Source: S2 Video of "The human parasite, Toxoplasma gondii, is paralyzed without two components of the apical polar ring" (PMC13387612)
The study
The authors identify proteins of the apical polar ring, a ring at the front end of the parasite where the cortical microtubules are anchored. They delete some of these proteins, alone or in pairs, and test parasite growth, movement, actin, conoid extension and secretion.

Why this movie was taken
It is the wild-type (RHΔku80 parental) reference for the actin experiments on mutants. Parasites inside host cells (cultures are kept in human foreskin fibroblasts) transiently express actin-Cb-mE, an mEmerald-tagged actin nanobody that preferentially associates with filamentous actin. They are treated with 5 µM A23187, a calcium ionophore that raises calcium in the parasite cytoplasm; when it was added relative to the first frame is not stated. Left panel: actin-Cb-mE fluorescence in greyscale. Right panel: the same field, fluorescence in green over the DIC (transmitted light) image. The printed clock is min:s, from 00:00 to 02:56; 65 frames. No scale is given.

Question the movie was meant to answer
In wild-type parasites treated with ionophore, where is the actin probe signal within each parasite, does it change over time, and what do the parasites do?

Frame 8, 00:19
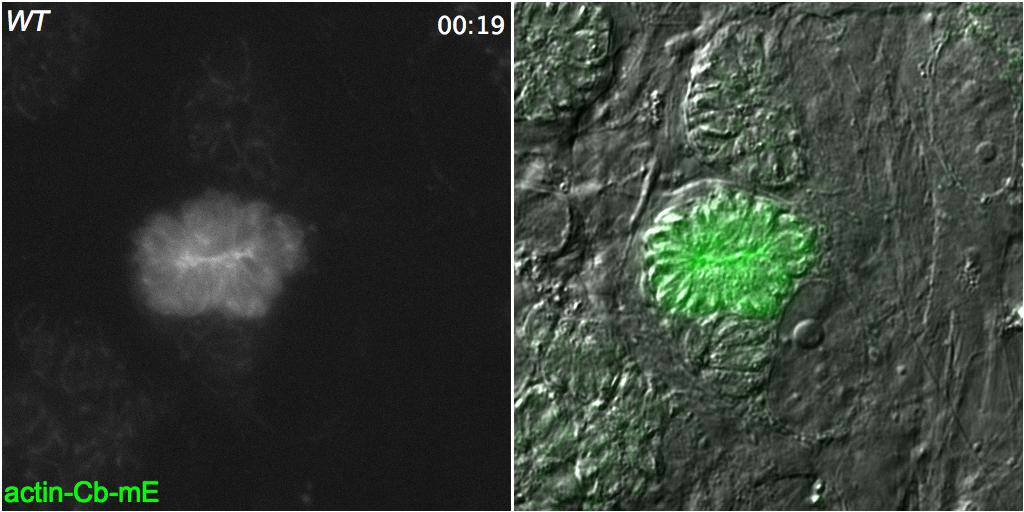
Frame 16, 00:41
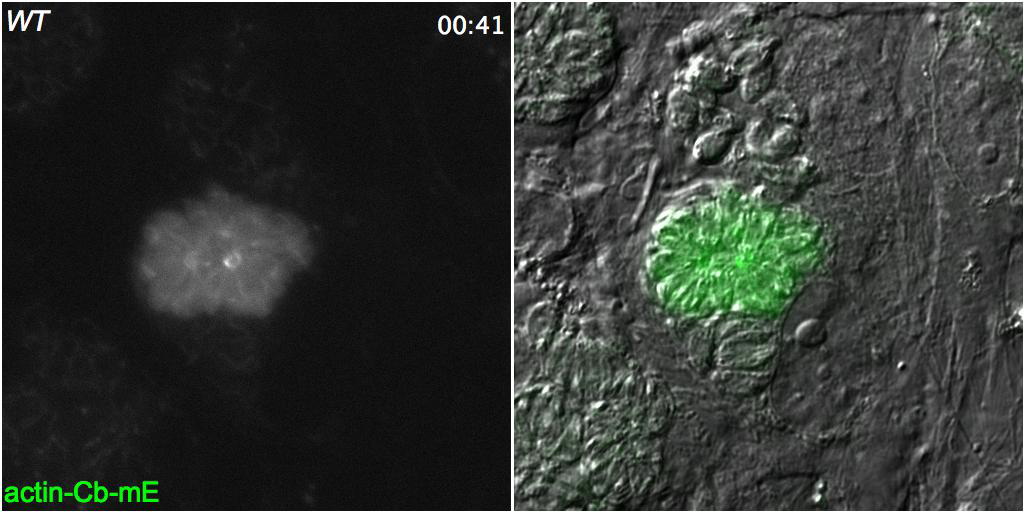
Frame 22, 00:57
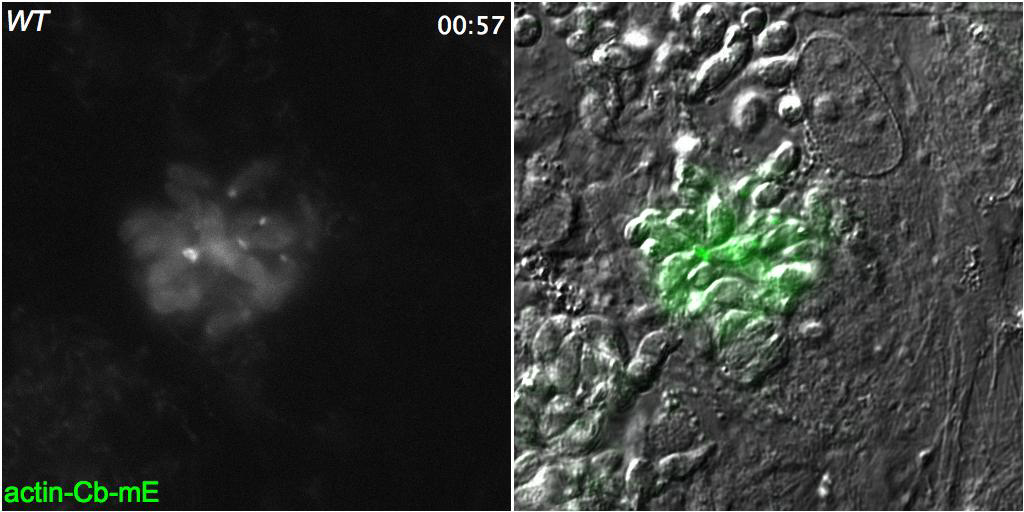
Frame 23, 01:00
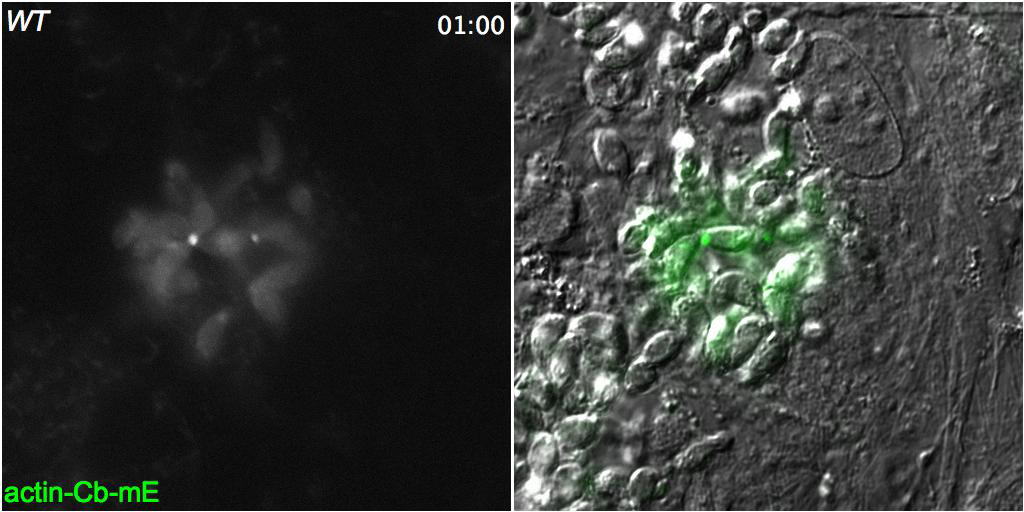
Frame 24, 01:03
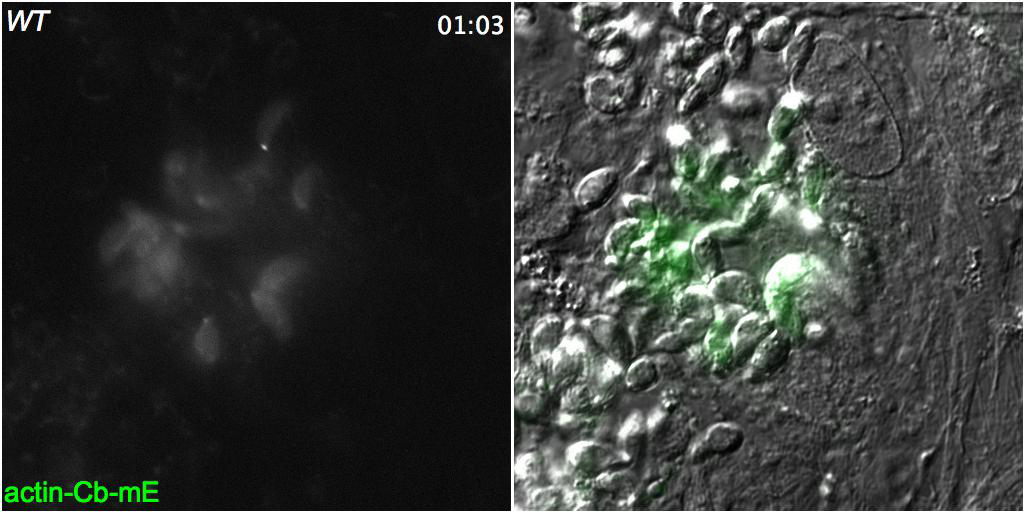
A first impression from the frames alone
Central actin reorganises in two steps before egress: the linear network fades, then compact foci build. The jagged central line fades from about 00:22 and is nearly gone by 00:30. Compact foci then rise strongly from about 00:35 to 00:55 while the parasites are still packed. Parasite outlines stay sharp, so focus is a weak explanation. From other work, calcium ionophore both collapses the intravacuolar network and causes basal F-actin accumulation before movement. Here the two seem separated by a low point of several seconds, which simple collapse of the line into foci would not predict. My inference is disassembly of the old network followed by new assembly or delivery at the basal poles.

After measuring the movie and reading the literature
Old actin network fades before rear actin builds
In the one labelled wild-type vacuole filmed, a calcium ionophore was followed by fading of the actin line at the centre of the Toxoplasma rosette over about 11 seconds and then by bright actin-probe spots building there just before the parasites left, an order already published for this parasite.

Limits first. There is one brightly labelled wild-type vacuole, one imaging plane, and a probe rather than actin. Formin or myosin dependence and a second wild-type vacuole cannot be tested here. The dim neighbouring vacuoles show no matching early fade but are too weak to count, and the double-knockout movie shows no trough.

Toxoplasma parasites in a vacuole sit in a rosette with rear ends joined at the centre by an actin-containing network. The first reader saw this central line fade and compact spots build, and inferred breakdown followed by new assembly or delivery.

In that vacuole (1 of 1) the sequence is real. Midline contrast drops from 0.65 at 0:19 to 0.22 at 0:30. Structured central signal falls from 452 to 253, then climbs to 1140 at frame 20. Frames 2-4 are out of focus, so the earlier brightening is refocusing, but DIC sharpness and body texture hold steady through frames 8-20. From frame 14 to 20 the total falls 5%, the body mean 17%, and the central share rises from 16.3 to 21.9%. The periphery gains share during the fade and loses it during the rise, as release followed by rearward delivery predicts.

The pause is not clean. On the right, a small ring of puncta appears on the old line by frames 11-12, while it is still fading, and fills in. Only the left site has a clear trough. Old network actin may seed the right focus.

The most useful comparison is the apr2 knockout movie (1 of 1 vacuole). The central network falls from 399 to 96 in about 29 s, no central focus follows, and apical caps brighten. In that mutant, fading does not require condensation into foci. This is suggestive for wild type, not proof. When wild-type parasites disperse, the right focus disappears and several parasites carry an end dot (about 5 of 8 in view at frame 33, by eye), arrowed as basal in Fig 6A. A residual-body share is possible.

The source paper reports the basal build-up (Fig 6A), not the fading or trough. The biology is published: network collapse 10-60 s after ionophore, before motility, then rear actin (Periz 2017); basal build-up needing formin 1 and myosin H and stalling without myosin A (Tosetti 2019); filaments depolymerising, then F-actin relocating to the basal end (2026).

The observation stands and the interpretation is plausible but unproven. What remains new is small: finer timing, a brief ring, and breakdown without central rebuild in one apr2 knockout vacuole.

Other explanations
1) The line condenses directly into foci: for, the right ring (f11-16) lies on the old line, its edges converge in the kymograph, and in S4 a central spot grows with no trough; against, foci are several times brighter than the line, periphery loses share as they grow, and in apr2 KO the line vanishes without foci, though that is a mutant. About 18% as main cause; partial seeding of the right focus cannot be excluded. 2) Focus or z movement of the centre: for, f2-5 refocusing, no stack; against, stable DIC and body texture f8-20 and bodies losing what the centre gains. About 8%. 3) Bleaching or display scaling: against, the centre share falls then rises within the same frames. About 2%. 4) Foci are partly residual body, not poles (not exclusive of the others): for, chromobody marks the residual body left behind; against, the right focus is gone by f22-24 and several parasites carry end dots. About 20% for a substantial share.

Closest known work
Nearest: PMC5375643 (Periz 2017; opened at passages): A23187 makes the chromobody network collapse at 10-60 s, before motility, then F-actin at the rear of leaving parasites. Same order and drug; differs in placing rear actin as parasites leave, with no trough or probe budget given. PMC13518913 (2026; opened): filaments 'depolymerised upon stimulation, the vacuole ruptured, and F-actin relocalised to the parasite basal end'; in PCKMT loss, vacuole rupture without basal accumulation. Same two events; no low point measured in the passages read. PMC6372287 (Tosetti 2019; opened): BIPPO basal accumulation shortly before egress and even without movement; needs FRM1 and MyoH, stalls without MyoA, independent of FRM2/3. PMC9436145 (Pcr2; opened): A23187 basal accumulation in 100% of WT (n=127). I did not view these papers' movies. Left as new: only the finer timing, the brief ring, and breakdown without central rebuild in one apr2 KO vacuole.

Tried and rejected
Focus, drift, bleaching and saturation as causes. A clean empty pause at both sites: rejected at the right, kept at the left. Dim neighbouring vacuoles as replicates: too weak, no early fade, unusable; the lower-left and upper-left boxes there include burned-in text and were ignored. S4 for a trough: none found; corrects my earlier wording that S4 was unmeasured. First S3 measurement centred on a screen label; discarded and redone. S6 Fig: does not show this.

